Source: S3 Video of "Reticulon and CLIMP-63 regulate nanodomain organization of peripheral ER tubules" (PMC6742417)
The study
The authors use STED super-resolution microscopy to study how a lumenal marker and resident proteins are arranged along peripheral endoplasmic reticulum (ER) tubules in cultured cells, and test the ER-shaping proteins reticulon 4a (RTN4a) and CLIMP-63 by overexpression and knockdown.

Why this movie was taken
It is part of the overexpression test. Live COS-7 cells at 37°C express ERmoxGFP, an inert green fluorescent protein held in the ER lumen; its signal is shown in grey. Three panels, each a small region with a peripheral ER tubule: left, ERmoxGFP alone (CTL); middle, with mCherry-CLIMP-63 (CLIMP-63 OX); right, with mCherry-RTN4a (RTN OX). The mCherry signal is not shown. One frame every 40 ms for 4 s, played at 10 frames per second. The methods give a region 3.84 µm square for this fast imaging; no scale bar or clock is visible in the frames seen. Labels and small arrowheads (<) are author annotations, visible in the last frame but not the first.

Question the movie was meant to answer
How is the lumenal marker distributed along a tubule over time, and does this differ when CLIMP-63 or RTN4a is overexpressed?

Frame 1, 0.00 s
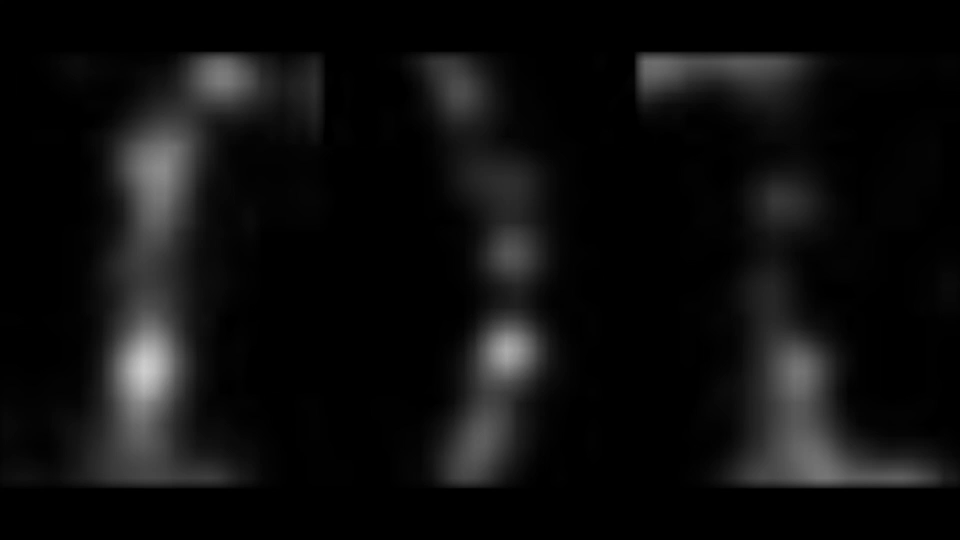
Each panel shows a peripheral ER tubule, a membrane tube continuous with the rest of the network, filled here with ERmoxGFP. This protein is inert and soluble, so its signal reports roughly how much lumen lies at each point. From other work, small lumenal proteins move fast: single-particle tracking gives a diffusivity near 0.6 µm²/s between faster jumps [PMC11643642], and bulk estimates are higher. Either should even out concentration over short distances within a frame or so. A lasting bright spot would therefore suggest a locally wider lumen, and a dim stretch a constricted one, unless something blocks passage.

The experiment pushes on two shapers: RTN4a, whose hairpins wedge into the cytoplasmic leaflet and promote high curvature, and CLIMP-63, whose lumenal coiled coils bridge and space opposing membranes in sheets [PMC6314542].

Already, none of the three tubules is evenly filled. The control tubule holds a dense pool near its base and a second, elongated one, linked by dimmer but still detectable lumen. With CLIMP-63, the marker sits in compact, bead-like pools separated by dim gaps; with RTN4a, it is sparse along mid-tubule and stronger toward the adjoining ER at both ends. Brightness may not be comparable between cells, and one frame cannot show whether these pools stay put, move or exchange contents.

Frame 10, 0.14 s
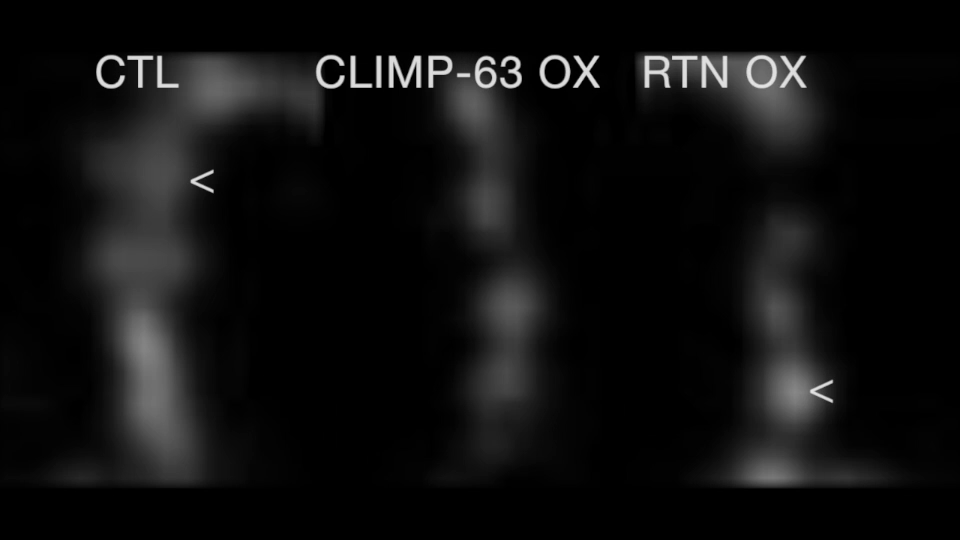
The lumenal signal is redrawn between successive acquisitions in all three tubules, too fast to follow any one pool. In the control, the dense pool near the base weakens and lengthens, while the upper stretch by the arrowhead stays well filled at first, then turns dim and broad. The broadening probably reflects the tubule shifting sideways during the scan, or a real change in width. With CLIMP-63, dim gaps and beads swap places. With RTN4a, lumen beside the arrowhead dims, then regains a compact pool, while mid-tubule gains only weaker beads.

The authors' arrowheads, now visible, stand beside the control and RTN4a tubules only. In the companion knockdown movie such marks show sites where the marker stays in place, so they probably do here, and the CLIMP-63 tubule was given none.

Even at 0.6 µm²/s a soluble protein spreads about 0.2 µm in 40 ms, enough to level neighbouring pools. Lasting constrictions alone would not reshuffle the pattern; brief local widening and narrowing could, but so could the few photons caught in each short exposure, or focus drift. No difference between conditions in dynamics can be claimed yet.

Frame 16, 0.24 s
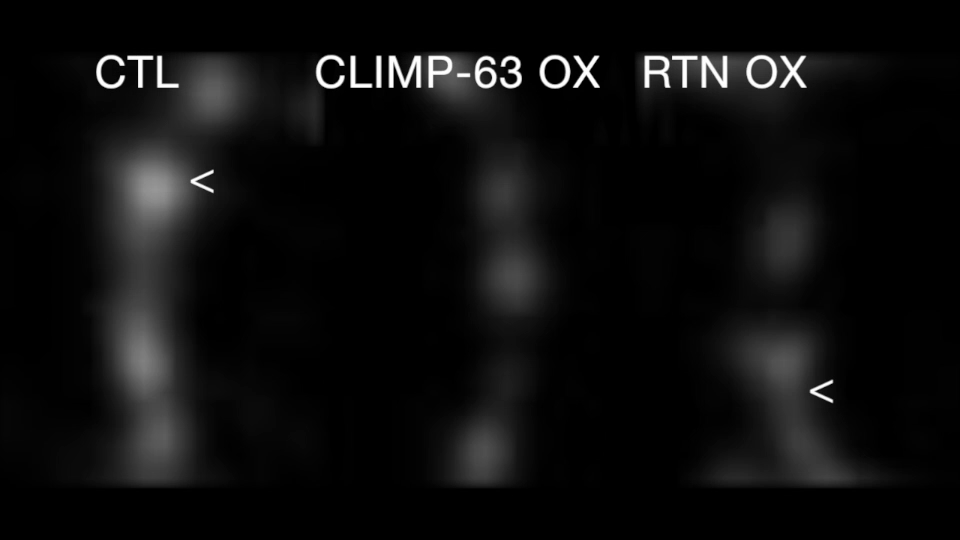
In the CLIMP-63 tubule, the lumen goes from beaded to almost evenly filled along its length and back to separate beads with a near-empty stretch, all over two successive acquisitions. Its gaps are therefore not lasting blockages, and the beading in the first frame was not a stable feature of this tubule. Free diffusion alone would flatten such pools, so beads that come and go this fast need either very quick local widening and narrowing, or no real change at all: few photons per scan would break up an evenly filled lumen in the same way. Only a place that stays filled over many acquisitions can separate the two.

The control tubule regains a strong pool beside its arrowhead, first within a chain of beads and then as one compact spot. Its earlier broad stretch has narrowed again, which fits a passing sideways movement better than lasting dilation.

With RTN4a, the pool beside the arrowhead gives way to a column joined to the large basal pool; both then weaken, leaving a wider patch just above the arrowhead and a separate mid-tubule bead. All three patterns still change.

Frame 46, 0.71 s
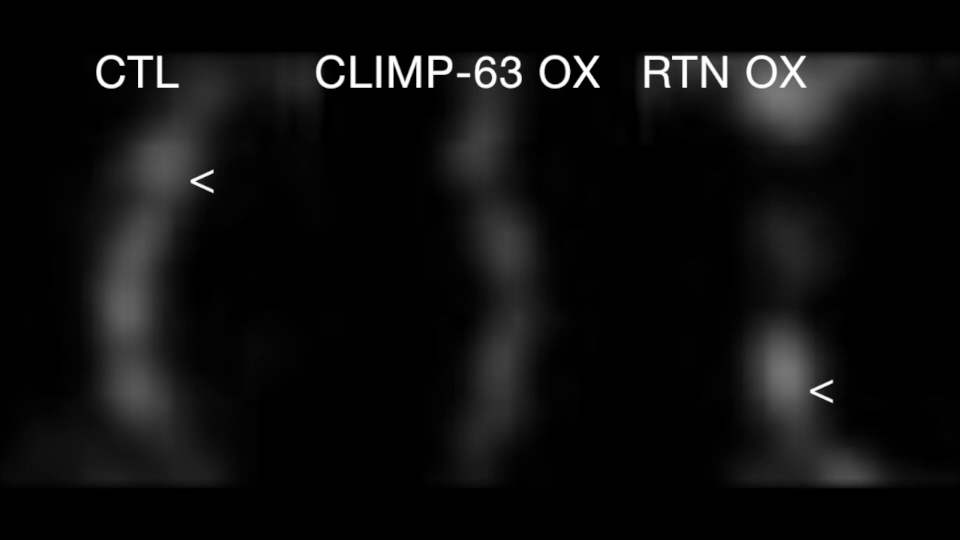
The lumenal pattern keeps changing, but some places along the tubules now look favoured. With RTN4a, the stretch beside the arrowhead changes form without emptying: it is a column, then a compact pool, weakens by 0.63 s, and is a strong pool again now, and it never falls below the tubule's average brightness. The tubule above it stays dimmer, carrying only faint, shifting beads, so underfilling there persists even though complete gaps do not. RTN4a could be narrowing that stretch beside a wider site, though uneven focus would look similar.

The control lumen also holds a recurring pool at its arrowhead, while its basal pool brightens, elongates, becomes a compact spot and then fades into the nearly continuous filling seen now. With CLIMP-63, beads again merge into an almost even column, without an obvious lasting site.

The control and CLIMP-63 tubules have also dimmed by roughly 35–40% since the start, probably by bleaching, so later beads rest on fewer photons. Recurrence at one place is harder to explain by random photon noise alone and fits a locally wider tubule. These frames do not resolve a pool travelling along a tubule.

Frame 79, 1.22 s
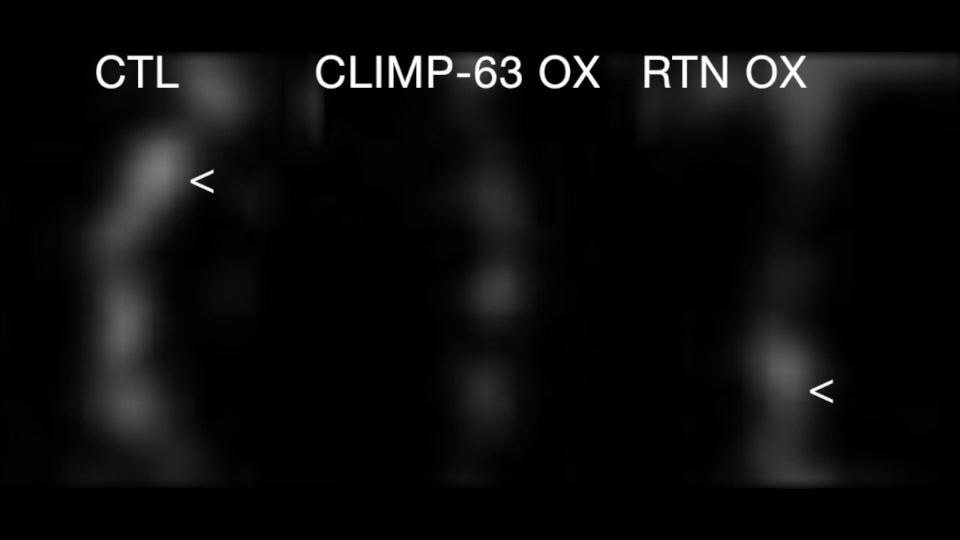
The RTN4a tubule now keeps a pool beside its arrowhead in every frame sampled over half a second, so this site looks more like a standing wide stretch of lumen than one that empties and refills. The pool joins the basal ER as a column at 0.97 s, is a separate bead beside a second one at 1.05 s, and peaks again at 1.13 s before weakening. The tubule above it stays underfilled throughout. Free diffusion would erase a pool this small within tens of milliseconds, so its persistence suggests local widening, or narrow necks that slow its exchange.

The control lumen behaves similarly but less strictly: its arrowhead pool condenses by 0.97 s, then shifts and stretches into the elongated column seen now, while the lower pools merge and split.

With CLIMP-63, beads give way to a nearly continuous column at 1.05 s, then to three weak beads, with no obvious fixed site. With one tubule per condition, these contrasts remain suggestive.

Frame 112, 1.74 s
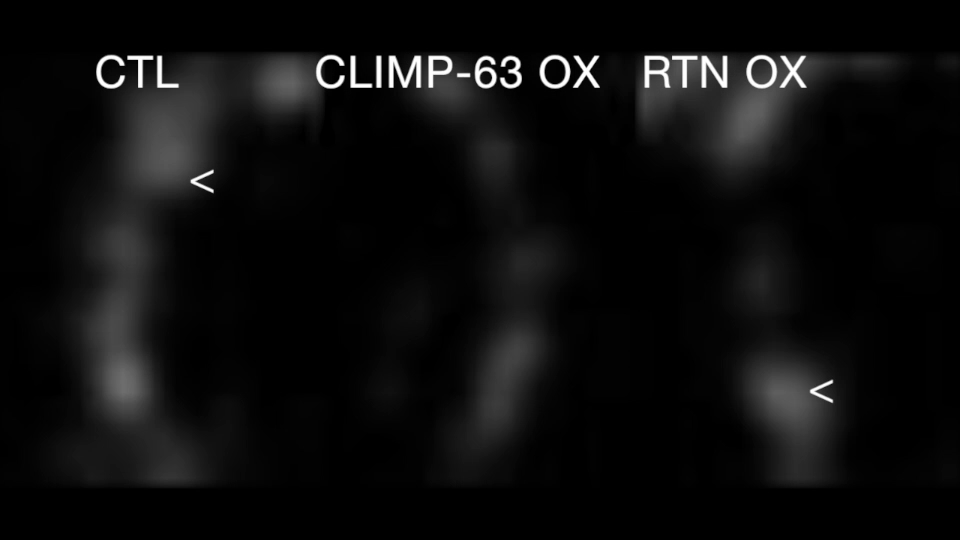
The RTN4a tubule's favoured site changes form from one acquisition to the next but never empties. Its lumen holds a compact pool just above the arrowhead at 1.32 s, stretches it into a column, flattens it by 1.57 s into weak, fairly even filling down to the basal ER, then concentrates marker there again by 1.74 s. Throughout, this stretch stays about 1.2 to 2.2 times as bright as the tubule's average. The tubule above carries a bead nearly as bright at 1.40 and 1.66 s, but not in between. A place that stays filled while its outline varies fits a lasting, open widening better than a sealed compartment, with photon noise probably adding to the variation.

The control lumen also alternates between separate pools and near-continuous filling (1.57 s), then breaks just below its arrowhead.

With CLIMP-63, a bead low in mid-tubule appears at much the same place at 1.40, 1.49, 1.57 and 1.66 s, but in the acquisitions between them the beads lie elsewhere, so no favoured site is shown. An elongated column then replaces it. The tubule also bends sideways, so some dimming may be movement out of focus. The tubules look alike frame by frame, but only the control and RTN4a tubules keep returning to the same place.

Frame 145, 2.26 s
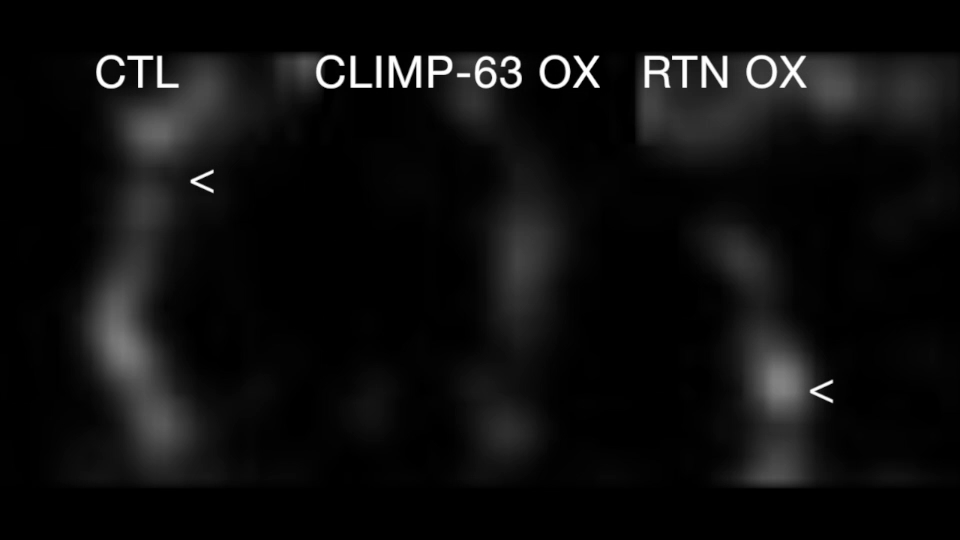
The RTN4a tubule's favoured site shifts its brightest point for a few acquisitions and then recovers. Its pool is at the arrowhead until about 1.84 s, sits just above it at 1.91 s, and by 2.01 s the brightest bead lies in mid-tubule while the arrowhead stretch dims. One acquisition later, near 2.03 s, a compact pool is back at the arrowhead; it becomes a column down to the basal ER at 2.09 s and a compact pool again from about 2.13 s. A widening that slides along the membrane would have to jump back within one acquisition, so brief fading at the site, with noise or a passing bead above, explains this better. The strongest underfilling now lies near the upper ER, broken briefly by a stub at 2.09 s.

The control lumen fills, loses and regains its arrowhead pool, which now lies above it while marker fills a bowed lower column. With CLIMP-63, a low bead lasts until 1.91 s, in most acquisitions though not all, the nearest this tubule has come to a favoured site; three spaced beads at 2.16 s then give way to a broad, dim column. No tubule has become static.

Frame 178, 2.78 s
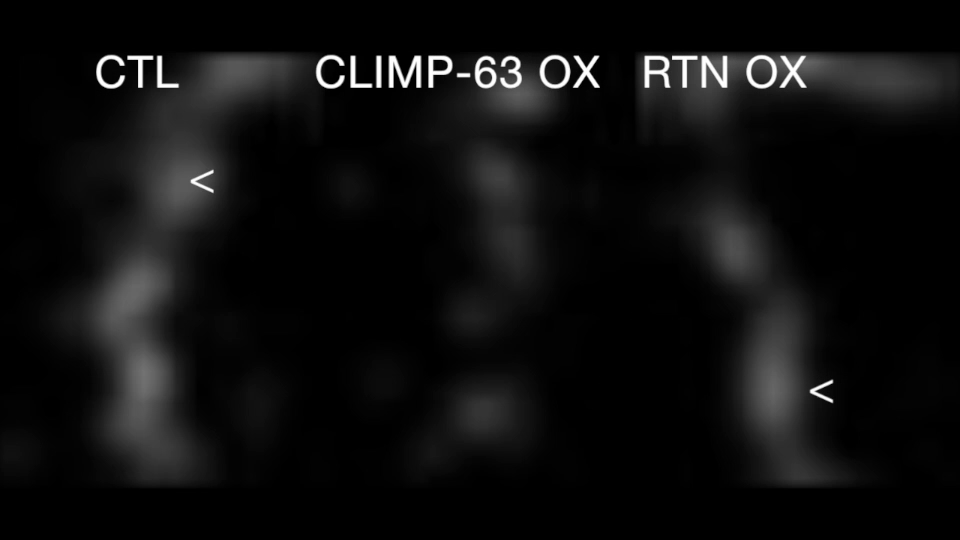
The RTN4a tubule keeps its favoured wide site: a pool lies at or just above the arrowhead in every frame sampled, compact at 2.43 s, joined to the basal ER at 2.60 s, strongest at 2.70 s and now a dimmer column. At its strongest it is about 2.4 times as bright as the tubule's average. The upper stretch instead flickers, nearly empty at 2.43 and 2.70 s but carrying a bead at 2.60 s and now. Marker may be trading between the two as each widens and narrows, although both held some at 2.26 s.

The control lumen refills beside its arrowhead from 2.35 s, while its lower part passes from three beads (2.43 s) to a continuous arc (2.51 s) and back to separate pools (2.70 s), so its breaks are fleeting.

With CLIMP-63, a low bead appears at 2.35, 2.51 and 2.78 s, but in most acquisitions between these the beads lie higher up, so this is weak evidence for a favoured site. Its dimness could simply reflect less ERmoxGFP or poorer focus.

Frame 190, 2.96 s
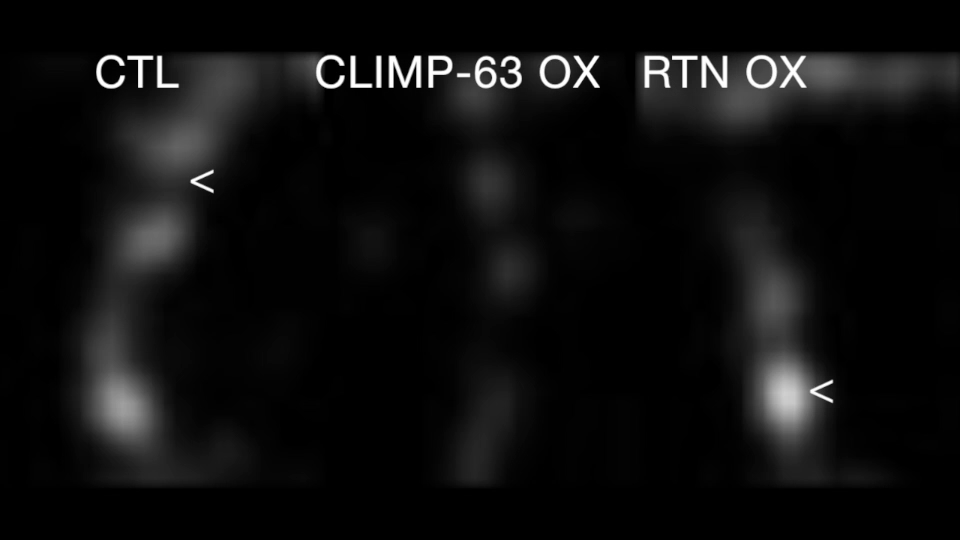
The control lumen holds a favoured wide site of its own, so a recurring pool is not peculiar to RTN4a overexpression. Its low pool persists from 2.84 s onward, stretching into a bowed column at 2.93 s and rounding up again now, while filling around the arrowhead changes from a pool to a continuous column to a gap. The dim neck above the low pool still carries marker, so the lumen is probably narrowed there rather than sealed.

The RTN4a tubule keeps its arrowhead pool throughout. The column reaching the basal ER at 2.93 s condenses into a compact, much brighter pool now, which fits its flanks narrowing as its centre widens. The adjoining stretch above is also brighter than at 2.93 s, so the simple trading I proposed in the last note is not supported.

With CLIMP-63, a mid-tubule bead (2.84, 2.93 s) and a low bead (2.78, 2.87 s) take turns as the brightest, but the low place also holds weak signal when mid-tubule dominates. With so dim a tubule, chance could produce this turn-taking, and it does not establish two sites.

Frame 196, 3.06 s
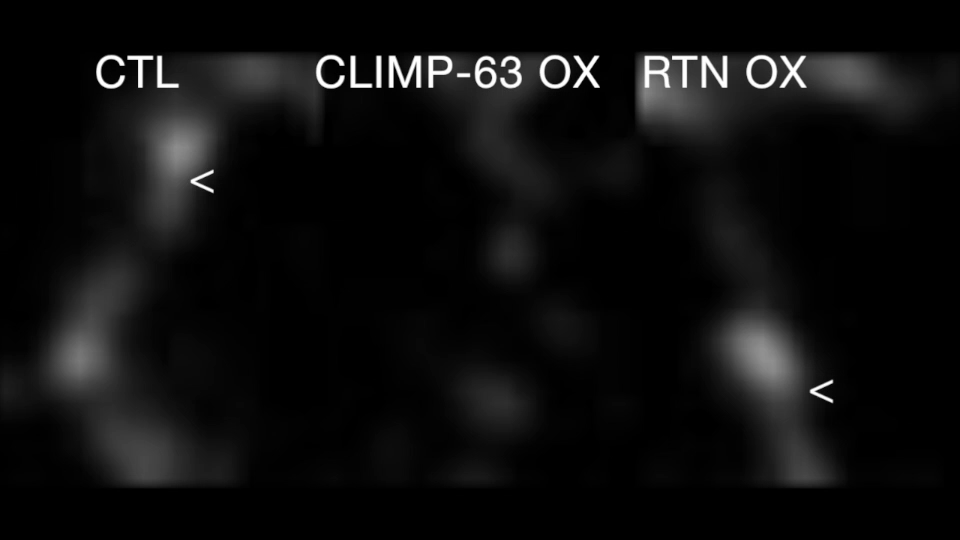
The control tubule is bending sharply, and its low pool moves with the bend, so this may be a site carried by the moving membrane rather than one fixed in space. By 3.01 s the pool lies at an outward kink with a short side extension, and it is now a rounder pool there while the tubule below is dim and broad. The extension and faint signal beyond it could mark a side branch, making this a junction with extra lumen, but sideways blur is possible. The gap at the control arrowhead has refilled, with a new break below it.

The RTN4a pool stretches into a dimmer column and re-forms just above the arrowhead, while marker now fills the lumen down to the basal ER. Its lower flank therefore did not stay narrow. A shifting widening fits, although this tubule also bends.

With CLIMP-63, paired beads give way to a faint arc, then scattered beads, including one again in mid-tubule; at this signal level, noise remains plausible.

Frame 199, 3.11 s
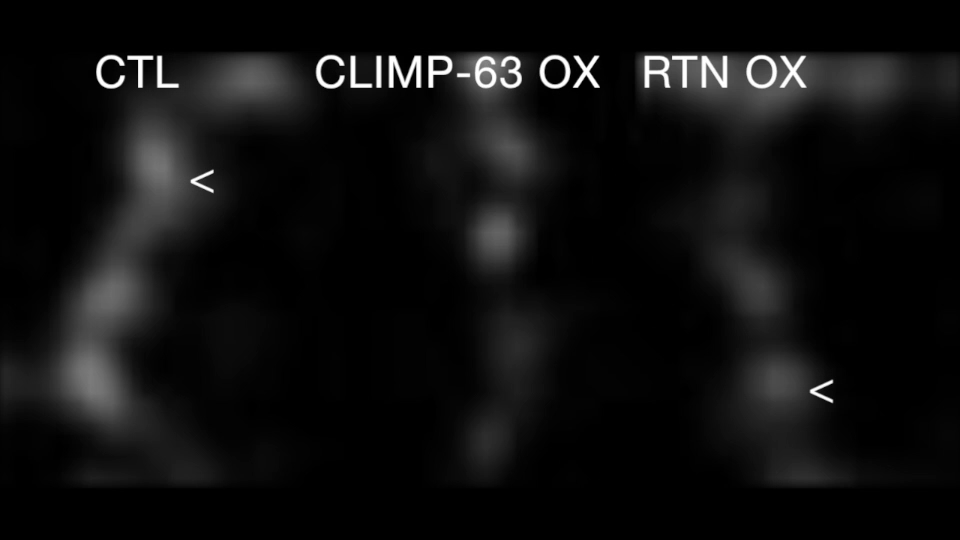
The RTN4a tubule's wide site breaks up within a single acquisition. Its strong pool just above the arrowhead is replaced by two weaker ones, one at the arrowhead and one in mid-tubule, with a dimmer neck between them close to where the pool had been. Soluble marker can spread about this far in 40 ms, but diffusion alone should leave a smooth spread rather than two peaks. The lumen may have pinched where it was widest, pushing contents both ways, although low photon counts could equally split a fading pool. The upper stretch fills a little more at the same time.

The control lumen reconnects: the break below its arrowhead closes into a beaded but continuous column. Its low pool stays at the kink beside the faint side signal, which modestly favours a junction there.

With CLIMP-63, a brighter mid-tubule bead lies slightly above the last one, with another toward the upper ER, while the lower tubule remains dim. The whole tubule almost doubles in brightness in this one acquisition, more than local reshaping would be expected to give, so focus or photon noise probably contributes.

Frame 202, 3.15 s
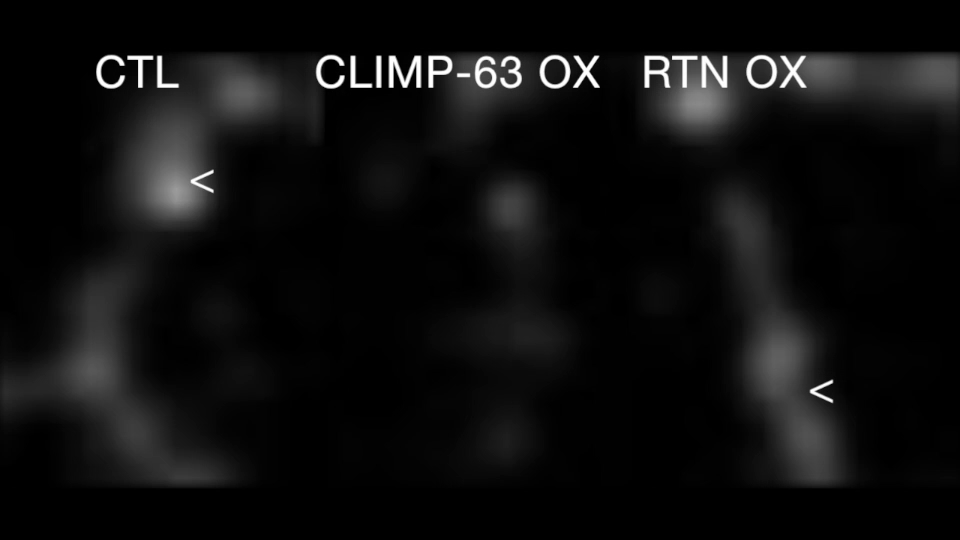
The RTN4a tubule re-forms its single wide site within one acquisition. The two weaker pools give way to one just above the arrowhead, between their former positions, with continuous lumen below to the basal ER and a thin filled column above. A split this quickly undone makes the pinch I proposed in the last note less secure; photon noise or a brief shape change would fit as well. Marker also concentrates in the upper ER, while a dark gap separates it from the tubule, so underfilling there recurs.

The control lumen now shows a three-way junction at its kink, as a side tubule clearly joins it, supporting the earlier guess. Yet the pool there fades to fairly even filling, so the junction alone does not hold extra lumen. Marker instead concentrates at the arrowhead, above a new dim break.

With CLIMP-63, two beads become one weaker bead lying between them, perhaps by merging, though one frame cannot distinguish that from separate fading and filling.

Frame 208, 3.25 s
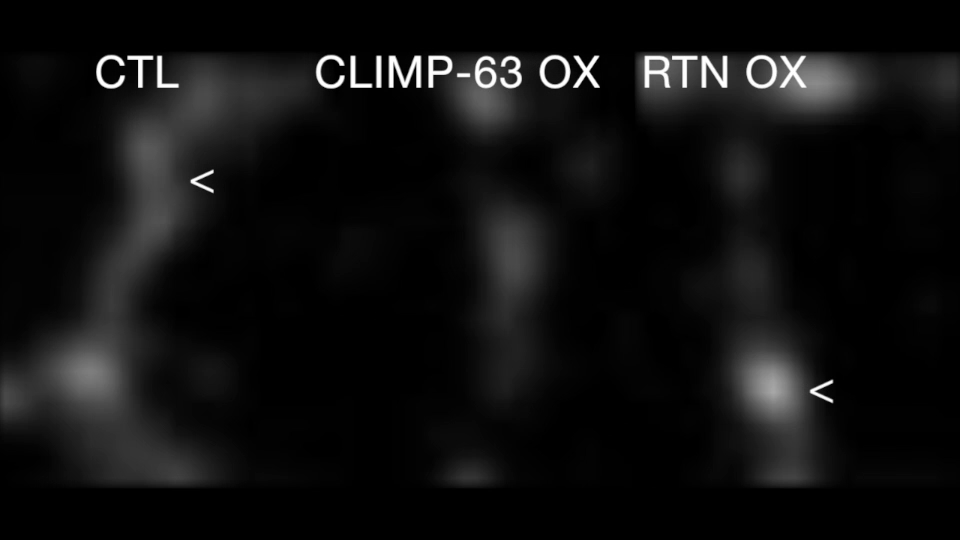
The control junction becomes a preferred site for lumenal marker again within two acquisitions, so its even filling in my last note was a passing state. As marker at the arrowhead declines, the tubule first holds three pools (arrowhead, mid-tubule and junction) at 3.20 s. It then becomes a continuous column down to a rounded pool at the junction, with marker also in the side tubule. The three arms may be exchanging contents there, but one pool fading as another fills does not show direct transfer. The break below the arrowhead has closed again, so any narrowing there was brief.

The RTN4a tubule keeps its wide site, broad and joined to the basal ER at 3.20 s, then compact and brighter at the arrowhead. The stretch above stays underfilled, holding only faint beads.

With CLIMP-63, the single bead gives way to a beaded but nearly continuous lumen, then an elongated mid-tubule pool. This tubule therefore remains open, and its earlier dim lower part was not lasting.

